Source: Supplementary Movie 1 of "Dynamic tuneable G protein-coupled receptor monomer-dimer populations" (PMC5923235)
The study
The authors use single-molecule and ensemble FRET, DEER spectroscopy and simulations to ask whether and how a G protein-coupled receptor, rat neurotensin receptor 1 (NTS1), associates with itself in membranes.

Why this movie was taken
It is the general single-molecule FRET recording. There are no cells: NTS1 purified from E. coli, carrying one dye at the intracellular end of transmembrane helix 4 (T186C), is put into an artificial DPhPC droplet interface bilayer at low density (about 0.43 receptors per square µm), with about four Cy5-labelled receptors per Cy3-labelled one. No ligand is mentioned. TIRF imaging with 532 nm excitation; donor and acceptor channels, recorded side by side on one camera, are overlaid in a single panel. Green is Cy3 (donor) emission; red is Cy5 (acceptor) emission, expected by FRET when the two dyes are within a few nanometres. Real time, 30 ms per frame, 199 frames. No clock or scale bar is visible in the frames supplied; whether background was subtracted is not stated for this file.

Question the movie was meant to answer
What donor and acceptor signals are seen in the bilayer, and how do they behave over time?

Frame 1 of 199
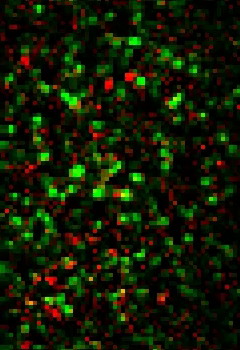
Purified NTS1, a seven-helix receptor that in neurons binds the peptide neurotensin and signals mainly through Gq, here sits in a fluid lipid bilayer without cytoskeleton, G proteins or, as far as stated, ligand. Any pairing must therefore come from receptors meeting as they diffuse, with the lipid as their only surroundings. The dye on the intracellular end of helix 4 makes proximity readable: a Cy3 receptor alone emits as donor, but with a Cy5 receptor within a few nanometres it passes on energy, so donor emission drops and acceptor emission appears. Most Cy5 receptors far from a donor should stay nearly dark at 532 nm, so the fourfold acceptor majority is largely unseen.

At this first moment the bilayer holds a mixed population. Many compact Cy3 spots are receptors without efficient transfer: monomers, or pairs whose partner is unlabelled, bleached or also Cy3. Fewer spots are dominated by Cy5 emission, probably receptors already close together, and some carry both signals, which could mean partial transfer or two receptors merely unresolved. Isolated single-pixel specks are probably noise, and direct Cy5 excitation could add some acceptor signal. One frame cannot show motion or how long any association lasts.

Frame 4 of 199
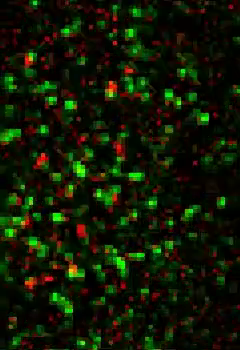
The receptors are diffusing laterally in the bilayer fast enough that most of the pattern has rearranged in about 90 ms. The Cy3 spots that can be followed move by roughly half their own width per 30 ms exposure, some stay nearly in place, and in this crowd linking individual receptors is often ambiguous. No overall shift between donor and acceptor emission is apparent.

Some receptors keep acceptor emission as they move. The Cy5-dominated spot near the upper left edge can be followed through all four frames with little displacement, beside donor emission. In the lower left, a spot carrying both signals persists for at least three frames next to an acceptor-rich one. Two freely diffusing receptors should stay within a few nanometres for well under a millisecond, so signal lasting tens of milliseconds probably reflects association rather than chance passing. Directly excited Cy5, small aggregates or unresolved neighbours could also persist. Elsewhere acceptor signals appear or fade, but diffusion, noise and dye blinking prevent calling these binding or separation.

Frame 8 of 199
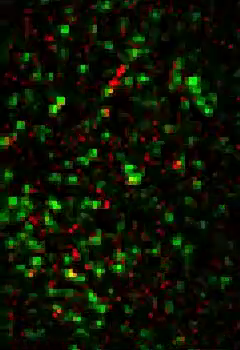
Some receptors hold their acceptor emission while many Cy3-only receptors in the crowd cannot be linked with confidence. The lower-left spot carrying both signals stays almost in place in every frame of this 120 ms interval, and its acceptor-rich neighbour persists too. This favours lasting association over a chance encounter, although a small aggregate or a trapped receptor could do the same. The spot's donor-to-acceptor balance shifts from frame to frame, which could reflect changing dye distance or orientation, photon noise, or a nearby Cy3 receptor blending in.

Across the bilayer, acceptor emission is being lost faster than donor emission: bright Cy5 spots fall from about 28 at frame 5 to 17 at frame 7, while bright Cy3 spots only go from about 71 to 65. Cy5 bleaching or entering dark states is the likeliest cause, although noise inflates the earliest counts.

Two acceptor-rich spots in the upper centre also persist and end closer together, but they remain resolvable, so they are far beyond FRET range of each other and this is not evidence of binding.

Other acceptor signals are shorter-lived. A bright spot left of centre lasts through frame 6 and is then lost, and the upper-left spot followed earlier cannot be traced past frame 4. Separation, Cy5 blinking or bleaching, and a larger diffusive step all remain possible.

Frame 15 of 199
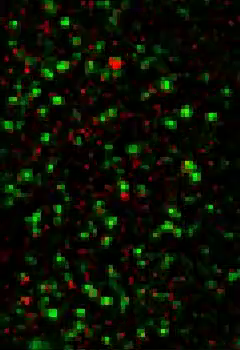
Several receptors keep acceptor emission for about 210 ms while their Cy3-only neighbours keep rearranging, strengthening the case for lasting associations over brief encounters. They are not clearly slower, since acceptor-bearing spots that can be followed step about as far per frame as Cy3 spots do. The two acceptor-rich spots in the upper centre wander together: they blend by frame 11, are distinct again at frame 14 and overlap once more at frame 15. Because they separate again, the merging is two emitters passing within the optical resolution limit, not demonstrated binding; each may itself be a FRET pair, an aggregate or directly excited Cy5.

Right of centre, one spot stays nearly in place while its emission goes from acceptor-rich to donor-dominated around frames 10–11, then back to mixed. The receptors may be changing dye distance or orientation, or Cy5 may be blinking, but a Cy3 neighbour blends in, so separation and rebinding cannot be inferred.

Below the upper pair, an acceptor-bearing spot persists to frame 14, then only donor emission remains at frame 15, an ambiguous loss of transfer. In the lower left, the mixed spot loses more than half its Cy5 emission at frame 9 while Cy3 stays almost in place without brightening, so Cy5 darkening fits as well as separation. Its acceptor-rich neighbour persists through most of the interval.

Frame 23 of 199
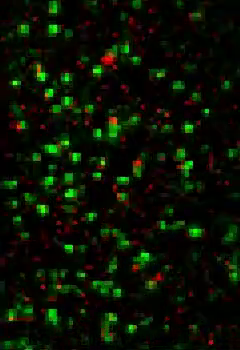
Receptors near the centre now give the best candidate so far for loss of energy transfer. Neighbouring donor and acceptor spots become a mixed spot at frame 16, are donor-weighted by frame 18 and show bright Cy3 with little Cy5 at frame 19. Losing acceptor while gaining donor emission in nearly one place is what a pair would do if its partner departed or its Cy5 blinked or bleached, but another Cy3 receptor drifting in could mimic it.

Above centre, the acceptor emission lost at frame 15 is back at frame 16 in almost the same place and stays nearly fixed to frame 23, about 200 ms, while the adjacent Cy3 signal comes and goes. A gap of a single frame fits a brief Cy5 dark state in one lasting complex better than separation and new binding, and the changing Cy3 may belong to passing receptors.

The upper acceptor-rich emitters stay close together, sometimes partly resolved. Such prolonged company probably indicates slow or trapped complexes, possibly an aggregate.

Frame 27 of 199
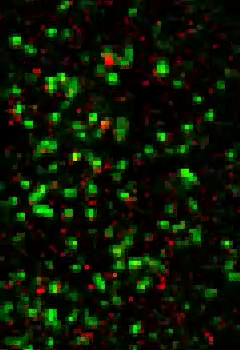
Some receptor assemblies keep their acceptor emission through all five frames (about 120 ms) while the Cy3-only population keeps reshuffling. The upper acceptor-rich emitter barely moves and looks more like a single spot, and an acceptor-rich spot in the lower right wanders only about its own width. Both fit slow complexes or trapped aggregates. Slowness alone does not show pairing, though: a Cy3-only spot in the lower left also stays fixed, so it may be a trapped receptor or contain a second Cy3.

The assembly above centre dims in Cy5 around frames 25–26, then a bright mixed spot appears beside the same site at frame 27. Cy5 blinking, changing dye geometry or a different complex arriving are all possible, and donor neighbours hide any matching Cy3 recovery. Left of centre, a spot with both signals holds its place from frames 25 to 27, probably partial transfer or overlapping receptors.

Right of centre, one acceptor-rich spot weakens and is lost by frame 26 without a clear donor gain. Farther to the right, a Cy3 site gains acceptor emission at frames 25–26 and is nearly pure Cy3 again at 27. Its donor stays bright throughout, so a brief visit by an acceptor-bearing complex fits as well as a short-lived pair.

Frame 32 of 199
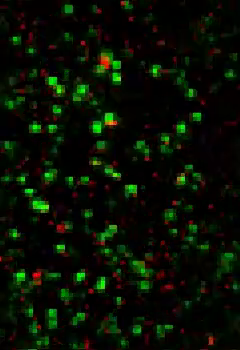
The receptor assembly above centre holds its acceptor emission for the whole 150 ms, moving little, while its donor signal changes. It is acceptor-rich, then strongly mixed at frame 28, donor-weighted at 29, and by 30–31 an acceptor-bearing spot lies between two resolvable Cy3 receptors. This supports a lasting complex visited by passing Cy3 receptors, so its swings in donor-to-acceptor balance need not mean binding and release.

Just left of centre, a nearly fixed Cy3 site gains acceptor emission at frames 29–30, is donor-dominated at 31 and dimly mixed at 32. Brief pairing, Cy5 blinking or a passing complex could each do this.

The upper acceptor-rich emitter and one in the lower left also stay put, varying in brightness. The fixed Cy3-only spot in the lower left persists too, as does another above it, so slow or trapped receptors clearly need not show FRET. The lower-right acceptor signal fades and is seen again at nearly the same place by 31–32, compatible with Cy5 blinking, though another complex could have arrived.

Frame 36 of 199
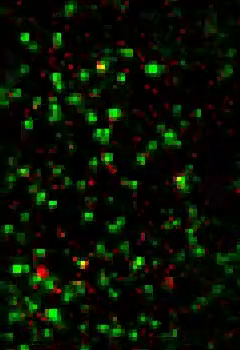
The complex above centre, which has shown acceptor emission since about frame 10 apart from a one-frame gap at 15, now looks as though it has lost most of its energy transfer. Cy5 still borders the Cy3 spot at frames 32–33, but by 34 Cy3 is bright with little Cy5 at nearly the same place, and it stays donor-dominated to 36 with faint acceptor emission nearby. Cy5 bleaching or blinking, partner departure, or a passing Cy3 receptor taking the spot's place could each explain this.

Near the centre, receptors change the opposite way: a donor-rich spot at frame 33 is mixed at 34, acceptor-rich at 35, and a weaker Cy5 signal remains beside Cy3 at 36. This resembles transient transfer, but crowding leaves identity uncertain.

Other assemblies persist. The mixed spot right of centre holds its place throughout, the lower-left emitter stays local and ends strongly Cy5-weighted, and the upper emitter becomes compact and mixed, through partial transfer or an overlapping Cy3 receptor.

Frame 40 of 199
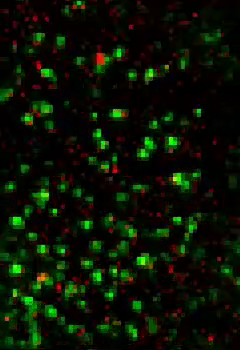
The receptor assemblies that hold acceptor emission outlast another 120 ms of Cy3-only reshuffling, but their donor-to-acceptor balance moves in different directions. The lower-left emitter stays in place and goes from strongly Cy5-weighted to dimmer and mixed by frame 40, whereas the upper one goes from mixed to strongly Cy5-weighted at 37, is less so at 38–39, and is Cy5-weighted again at 40. Changing dye geometry, Cy5 blinking or overlapping Cy3 receptors could each do this, so neither shows unbinding or binding.

Above centre, Cy5 is again seen beside Cy3 at frames 37–38, the spot is mixed at 39, and Cy5 borders Cy3 at 40. This weakens my earlier impression of lasting loss of transfer there; blinking, a passing Cy3 receptor or a new complex fits better.

Near the lower-left emitter, another mixed spot loses both signals by frame 38. Without a donor gain, the complex probably diffused away or its Cy3 went dark, rather than separating in place.

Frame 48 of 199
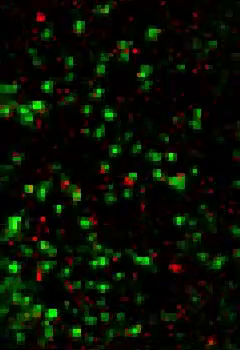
The long-lived upper receptor assembly now loses its acceptor emission: strongly Cy5-weighted at frame 40, it is mixed at 41, brightens in both dyes at 42, dims in Cy5 at 43–44 and shows no clear Cy5 from 45 to 48. Cy3 stays at nearly the same brightness throughout and does not gain as Cy5 is lost, so Cy5 bleaching or diffusion of the acceptor-bearing complex away from a Cy3 neighbour is as plausible as separation.

The lower-left assembly keeps its acceptor emission for the full 240 ms. It brightens in Cy5, becomes strongly mixed at frame 45, and by 48 Cy5 borders a Cy3 spot. A new acceptor-rich spot above it appears beside Cy3 at frame 44, then weakens by 47–48. To its right, a mixed spot at frames 43–44 turns donor-weighted at 45, a brief candidate loss of transfer complicated by Cy3 neighbours.

Two emitters in the lower right persist as nearly pure Cy5, one throughout and one from frame 44. These could be very efficient pairs, but with so little Cy3, directly excited Cy5 receptors are a serious alternative.

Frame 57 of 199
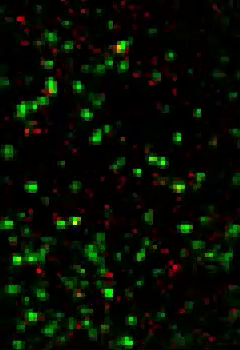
The upper receptor assembly regains acceptor emission: it is strongly mixed at frame 49, nearly pure Cy3 at 50–51, carries more Cy5 than Cy3 at 53, then varies and remains mixed at 57. Unless a new complex has taken its place, reversible Cy5 darkening, altered dye geometry or overlapping Cy3 receptors now fit better than the permanent bleaching or departure I considered at frame 48.

The long-lived lower-left assembly loses its acceptor emission at 49–52, while a Cy3 receptor shows close beside it. Cy5 then returns at the same place at 53 and 55–57 with little Cy3. That is another reversible loss, better explained by Cy5 blinking than by a partner leaving and returning.

In the lower centre, an acceptor-bearing assembly appears beside Cy3 receptors at frame 52. Its Cy5 brightens at 54–55 and is weaker at 57, while a resolvable Cy3 neighbour persists alongside. New pairing, Cy5 recovery or an arriving complex could start this.

Near the centre, a Cy5-weighted emitter lasts to frame 53 and is lost by 54 without donor gain. The lowest of the two nearly pure Cy5 emitters is lost at 57 the same way, consistent with blinking, bleaching or diffusion away. The other persists.

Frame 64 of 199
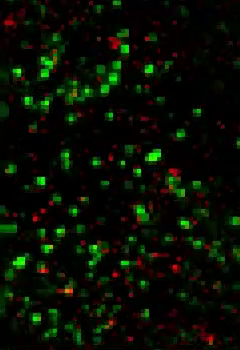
A nearly stationary receptor assembly in the lower left strengthens its acceptor emission. It is small and mixed through frames 57–61, turns strongly Cy5-weighted at 62, and stays bright and mixed to 64. Cy3 does not fall correspondingly and instead stays part of the signal, so a second complex joining or Cy5 recovering fits at least as well as a closer pair. A smaller Cy5 emitter just above it also stays local, and gains intensity beside Cy3 at 64.

The upper assembly does show an exchange: from 61 to 64 its acceptor emission rises by about a third while Cy3 at the site falls to about a third. More efficient transfer would look like this, but separate Cy3 receptors lie around it, and one moving off would also lower the donor signal.

The lowest nearly pure Cy5 emitter, which I called lost at 57, is back at about the same place from 58 to 64. That favours brief Cy5 darkening over bleaching, and its companion persists throughout. With so little Cy3, direct excitation remains possible for both.

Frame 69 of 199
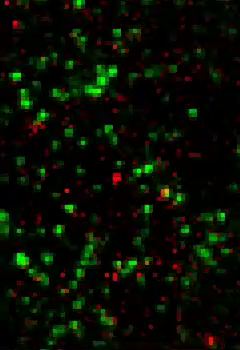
A receptor assembly right of centre gains acceptor emission while staying local. It is donor-weighted at frame 65, mixed from 66–67 with Cy5 along one side, and by 69 a strongly mixed spot is resolvable from a Cy3 neighbour. Closer dye approach, Cy5 recovery or an arriving complex could each cause this. An acceptor-rich spot had bordered the site at 64, so a new encounter is not required.

Nearer the centre, a bright, nearly pure Cy5 emitter appears at 68 and holds to 69. No clear Cy3 spot precedes it, so a donor there did not visibly acquire a partner. Arrival of an efficient pair or directly excited Cy5 is likelier.

The upper assembly loses clear Cy5 at 65 and shows only a weak mixed signal nearby at 69. Cy3 does not brighten in its place, so this is not the reverse of the exchange seen at 61–64. The lower-left one dims over 65–67, brightens again at 68 and is weak at 69, as a blinking Cy5 would.

Above centre, several Cy3 receptors stay crowded along an arc with little acceptor emission. Slowed or trapped receptors can evidently be neighbours at optical scale without detectable FRET.

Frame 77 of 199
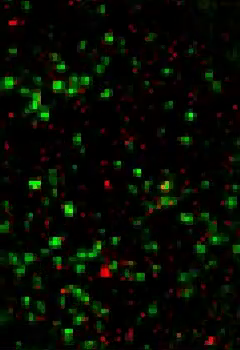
The receptor assembly right of centre keeps its mixed emission for most of these 240 ms: strongly mixed at frames 70 and 72–73, weakening in Cy5 at 74–75, nearly pure Cy3 at 76 and mixed again at 77. If it is the same assembly, reversible changes in transfer, Cy5 blinking or passing Cy3 receptors fit better than permanent separation.

A Cy5-weighted emitter in the lower centre also stays local throughout, beside changing Cy3 neighbours, and is brightest at 77. No Cy3 spot clearly dims in exchange, so another acceptor-bearing complex joining or Cy5 recovery fits as well as tighter pairing. The nearly pure Cy5 emitter near the centre is not clear at 72, then returns nearby, while the lowest one is lost at 74 and back by 75–76. Both fit Cy5 blinking.

The crowded Cy3 receptors above centre largely disperse by 74. This weakens my suggestion at frame 69 that they were slowed or trapped: a chance gathering of mobile receptors is enough.

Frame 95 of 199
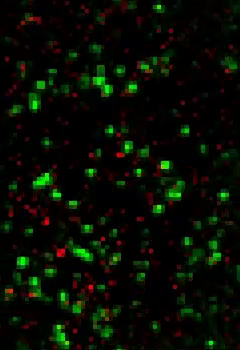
A fixed receptor pair near the lower right edge now shows the clearest loss of energy transfer so far. This was the lowest nearly pure Cy5 emitter. Its acceptor emission is strong to frame 82, weaker at 83, dim at 84–85, returns with some Cy3 at 86, and at 87 (about 2.6 s) Cy3 is bright at exactly the same place with Cy5 gone. The Cy3 then stays fixed and bright to 95. A donor unquenched as its acceptor is lost explains this best, so the emitter was probably an efficient Cy3–Cy5 pair rather than directly excited Cy5. Cy5 bleaching or departure of the partner would look the same. The faint acceptor-channel signal left at this site, about a fifth of the Cy3 signal, is probably donor leakage, so such traces elsewhere mean little. The companion Cy5 emitter farther up goes dark at about 82 with no Cy3 appearing, which suits direct excitation or a complex moving away.

Right of centre, the assembly is mixed at frame 80, brighter in Cy5 at 83, weaker at 86–89 beside a separate Cy5 emitter, mixed at 91–92 and mostly Cy3 at 93–95. Its earlier reversals favour blinking, changing dye geometry or passing Cy3 receptors.

The bright lower-centre Cy5 emitter dims by 80 and is lost at 86 without a lasting Cy3 gain. Two bright Cy3 patches on the left stay local with little Cy5, so slow or gathered receptors again need not show FRET.

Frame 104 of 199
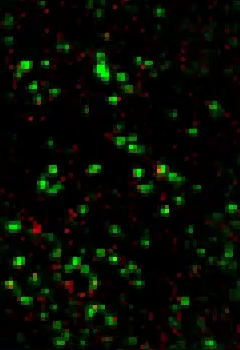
The receptor assembly right of centre regains acceptor emission: mostly Cy3 at frame 95, it is strongly mixed at 96, stays mixed through 97–100, is mainly Cy3 at 101 and strongly mixed again by 104. This weakens any reading of frame 95 as a definite separation. Cy5 blinking, changing dye geometry or exchange with mobile Cy3 neighbours fits better, especially since a separate bright Cy5 emitter lies alongside at 101.

In the lower left, a Cy5-rich emitter stays local from 95 to 99. Cy3 then appears on one side of it at 99–100, while Cy5 is still bright, and by 101–102 Cy3 is bright with little or no Cy5. That is a candidate loss of transfer, but because the two emissions are first seen side by side, an arriving Cy3 receptor followed by loss of Cy5 would look similar.

Just above, another emitter strengthens in Cy5 by 101 and persists to 104 without obvious donor loss, so directly excited Cy5 remains possible. The Cy3 receptor left at the lower right edge stays fixed and bright without regaining Cy5, so its loss of transfer looks permanent on this timescale. The bright Cy3 group above centre stays local with little acceptor emission, again showing that neighbours need not be FRET partners.

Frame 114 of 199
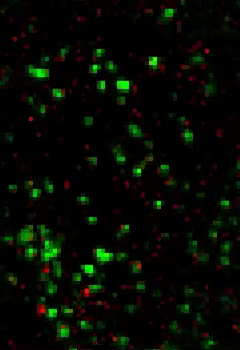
Receptors in the lower centre keep acceptor emission nearby for most of these 300 ms while its balance with Cy3 swings both ways. The site is mixed at frame 106, strongly Cy5-weighted at 107 and donor-weighted at 108–110, and has Cy5 beside Cy3 at 112–114. If one assembly persists there, Cy5 blinking, changing dye geometry or passing Cy3 receptors explain this better than permanent separation.

The assembly right of centre is strongly mixed at 106–107, mainly Cy3 by 109, mixed again at 112 and weak at 114. This late loss brings no matching Cy3 gain, so diffusion away or dye darkening is as plausible as dissociation.

The Cy3 receptor left at the lower right edge dims from 107, is dark at 109 and is back in exactly the same place from 110. A receptor that has not moved must be blinking, which shows how easily a dye's dark state could pass for departure elsewhere.

On the lower left, a Cy3 site gains Cy5 alongside at 106 but shows little by 107, a brief encounter or a blink.

The bright Cy3 group above centre loosens into separate receptors from 109, while others gather in the lower left with little Cy5. That favours chance crowding of mobile receptors over stable clusters.

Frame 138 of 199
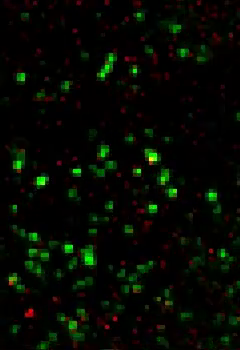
A slow, acceptor-emitting receptor or assembly in the lower left outlasts repeated rearrangement of the mobile Cy3 receptors. Its nearly pure Cy5 emission recurs within a few spot widths over the whole 720 ms, weak at frames 118 and 126 and bright at 122 and 130–138. The Cy3 receptor beside it at 114 is not needed for that later emission, so an efficient pair or a directly excited, blinking Cy5 receptor fits better than exchange with that neighbour.

Farther up, a Cy5-rich emitter borders bright Cy3 receptors at 126–130, is strongly mixed at 133, weaker at 134 and lost by 138. Cy3 at its site does not brighten as Cy5 is lost, so diffusion away, Cy5 bleaching or blinking is as plausible as dissociation.

Right of centre, a site already mixed at 123–127 is mainly Cy3 at 128–130, strongly mixed at 131–134, donor-weighted at 135 and mixed again to 138. Because Cy3 stays bright, and even strengthens while Cy5 is high, an acceptor-bearing complex overlapping a separate Cy3 receptor is as plausible as repeated pairing with partial transfer.

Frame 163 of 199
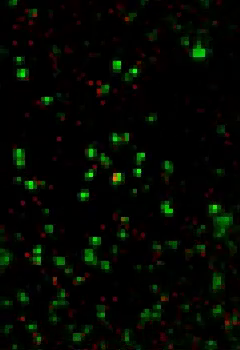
The slow Cy5 emitter in the lower left, followed through the previous interval, loses its acceptor emission as a Cy3 receptor lights up at its site. It is bright and nearly pure Cy5 to frame 151, weaker at 152, carries both dyes at 153 (about 4.6 s), and at 154 only Cy3 remains there, which can be followed for several frames. With almost no Cy3 beforehand, this is what an efficient pair would do when its Cy5 bleaches or its partner leaves, and it makes direct Cy5 excitation less likely for this emitter. A Cy3 receptor arriving in the same frame is possible but would be a coincidence.

Right of centre, the mixed site keeps Cy5 beside distinct Cy3 receptors at 142–147, weakens by 151 and is mainly Cy3 by 152–154. This is another candidate loss of transfer, though the separate Cy3 neighbours favour the overlap explanation I raised at 138.

Closer to the centre, faint acceptor emission flickers beside Cy3 at 156–157, and a mixed spot stands out from 159, is brightest in both dyes at 161 and persists to 163. New pairing, Cy5 recovery or an arriving complex could do this, as the emission before 159 is too weak to link.

In the upper right, a diffuse Cy3 patch present from about 142 varies in brightness and is compact at 163 with almost no Cy5. It may be crowded receptors or a Cy3-bearing aggregate.

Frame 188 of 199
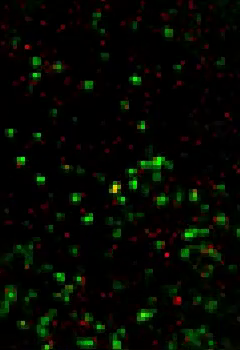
The receptor assembly near the centre turns out to be lasting, since acceptor emission recurs within a few spot widths over these 750 ms while Cy3-only neighbours rearrange. This makes the strong Cy5 at frame 163 more than a chance encounter, although the start of the association remains unseen.

The assembly is dim at 166–169, and at 171 its Cy5 lies along one side of a bright Cy3 spot. From 172 to 176 Cy5 stays nearly constant while Cy3 falls away, leaving nearly pure Cy5 at 175–177 with Cy3 receptors resolvable beside it. Since the acceptor did not gain what the donor lost, overlapping neighbours probably supplied much of the earlier donor signal. From 178 to 188 it carries strong emission from both dyes in one compact, slow spot. A paired receptor whose dyes have moved or reoriented, giving partial transfer, would look like this, as would a small complex with an extra Cy3 receptor. Directly excited Cy5 beside Cy3 remains possible.

The bright upper-right Cy3 patch is gone by 167, through dispersal of crowded receptors or an aggregate leaving the illuminated layer.

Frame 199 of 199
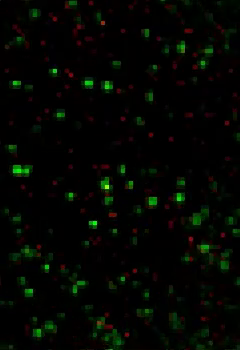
The receptor assembly near the centre keeps its acceptor emission for most of the final 330 ms, then ends donor-weighted. It is Cy5-weighted at frame 189, weaker at 190–192 beside a bright Cy3 receptor, strongly mixed again at 193–195, and still so at 197–198 with Cy3 along one side. In the last frame Cy3 remains and acceptor emission has dropped to about half. This could be the start of separation, but the similar dip at 190–192 recovered, so Cy5 blinking, altered dye geometry or an overlapping Cy3 receptor is equally plausible, and the recording stops before any return could be seen.

In the lower centre, a Cy3-rich receptor site gains acceptor emission at 190 and 192, with a gap at 191, and loses it from 193 as its Cy3 also fades, so diffusion away or dye darkening fits better than dissociation in place.

Two bright Cy3 receptors at the left edge end side by side without clear Cy5. Overall, persistent acceptor emission supports some lasting association amid mobile receptors, but this overlay alone cannot establish binding or release rates.

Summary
Purified NTS1 receptors diffuse in a fluid bilayer and can meet without cytoskeleton or G protein. A Cy3 receptor close to a Cy5 receptor passes on energy, so acceptor emission reports proximity. Over about 6 s, most Cy3 receptors moved by about half a spot width per 30 ms with little Cy5 signal, while a minority of sites held acceptor emission. The upper assembly persisted from early on, lost clear Cy5 at about 1.3–1.4 s, and regained it, or was replaced, by 1.44 s. Right of centre, acceptor emission kept returning until about 4.4 s amid Cy3 neighbours. Two nearly pure Cy5 emitters gave way to Cy3 in place: one fixed near the lower right edge at about 2.6 s, and one in the lower left, seen from about 3.4 s, at about 4.6 s. Near the centre, acceptor emission recurred from about 4.7 s and had halved in the last frame. Detectable Cy5 spots fell from about 46 per frame at the start to 25 by 0.7–1.5 s and 7 at the end, and Cy3 spots from about 86 to 44, so bleaching probably shapes the whole record.

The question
Partly answered. The bilayer contains mobile Cy3-only receptors, fewer mixed spots and fewer Cy5-dominated ones (frames 1, 27, 57 and 104). About 40% of Cy5 spots lie on a Cy3 spot, roughly three times the chance level, though Cy3 leakage adds some. Acceptor emission persists or recurs for hundreds of milliseconds (upper assembly, frames 18–64; lower left, 114–152; near centre, 159–198), far longer than a chance passage within FRET range, so some lasting association is likely. Replacement of Cy5 by Cy3 in place (frames 86–87, 152–154) is the best evidence that acceptor emission was FRET. Other candidate losses (frames 16–19, 95, 101, 199) are not secure: across the field, Cy5 loss with Cy3 gain was no commoner than in deliberately misaligned channels. Dimer size, interface and binding or release rates cannot be read here.

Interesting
1. The two Cy5-to-Cy3 switches look like loss of transfer in single pairs. In the fixed pair, Cy3 stayed and later blinked (frame 109) without moving. Fairly confident of the loss, unsure whether Cy5 bleached or the partner left. Elsewhere Cy5 often returned near the same place (frames 14–16, 48–49, 95–96), which suits blinking or changing geometry. Probing Cy5 directly, with a rigid double-labelled control, would separate these.

2. Most Cy3 receptors show little transfer, even at frame 1, despite the fourfold Cy5 excess. Most may be monomeric at this density, or paired in geometries that transfer poorly; dark Cy5 could also contribute. Short-lived dimers are known for another receptor of this class, D2, at about 68 ms in cells (PMC5913388). Moderately sure of the pattern, less of the cause. Alternating donor and acceptor excitation across receptor densities and label sites would test it.

3. A few acceptor-bearing emitters are nearly fixed, but among spots that could be followed for five frames or more, those with Cy5 moved about as far per frame as Cy3 spots. Pairing thus causes no obvious slowing here, and fixed sites may be trapped receptors or aggregates. Low to moderate confidence, since fast spots are lost. Comparing diffusion with known monomers and crosslinked dimers would test this.

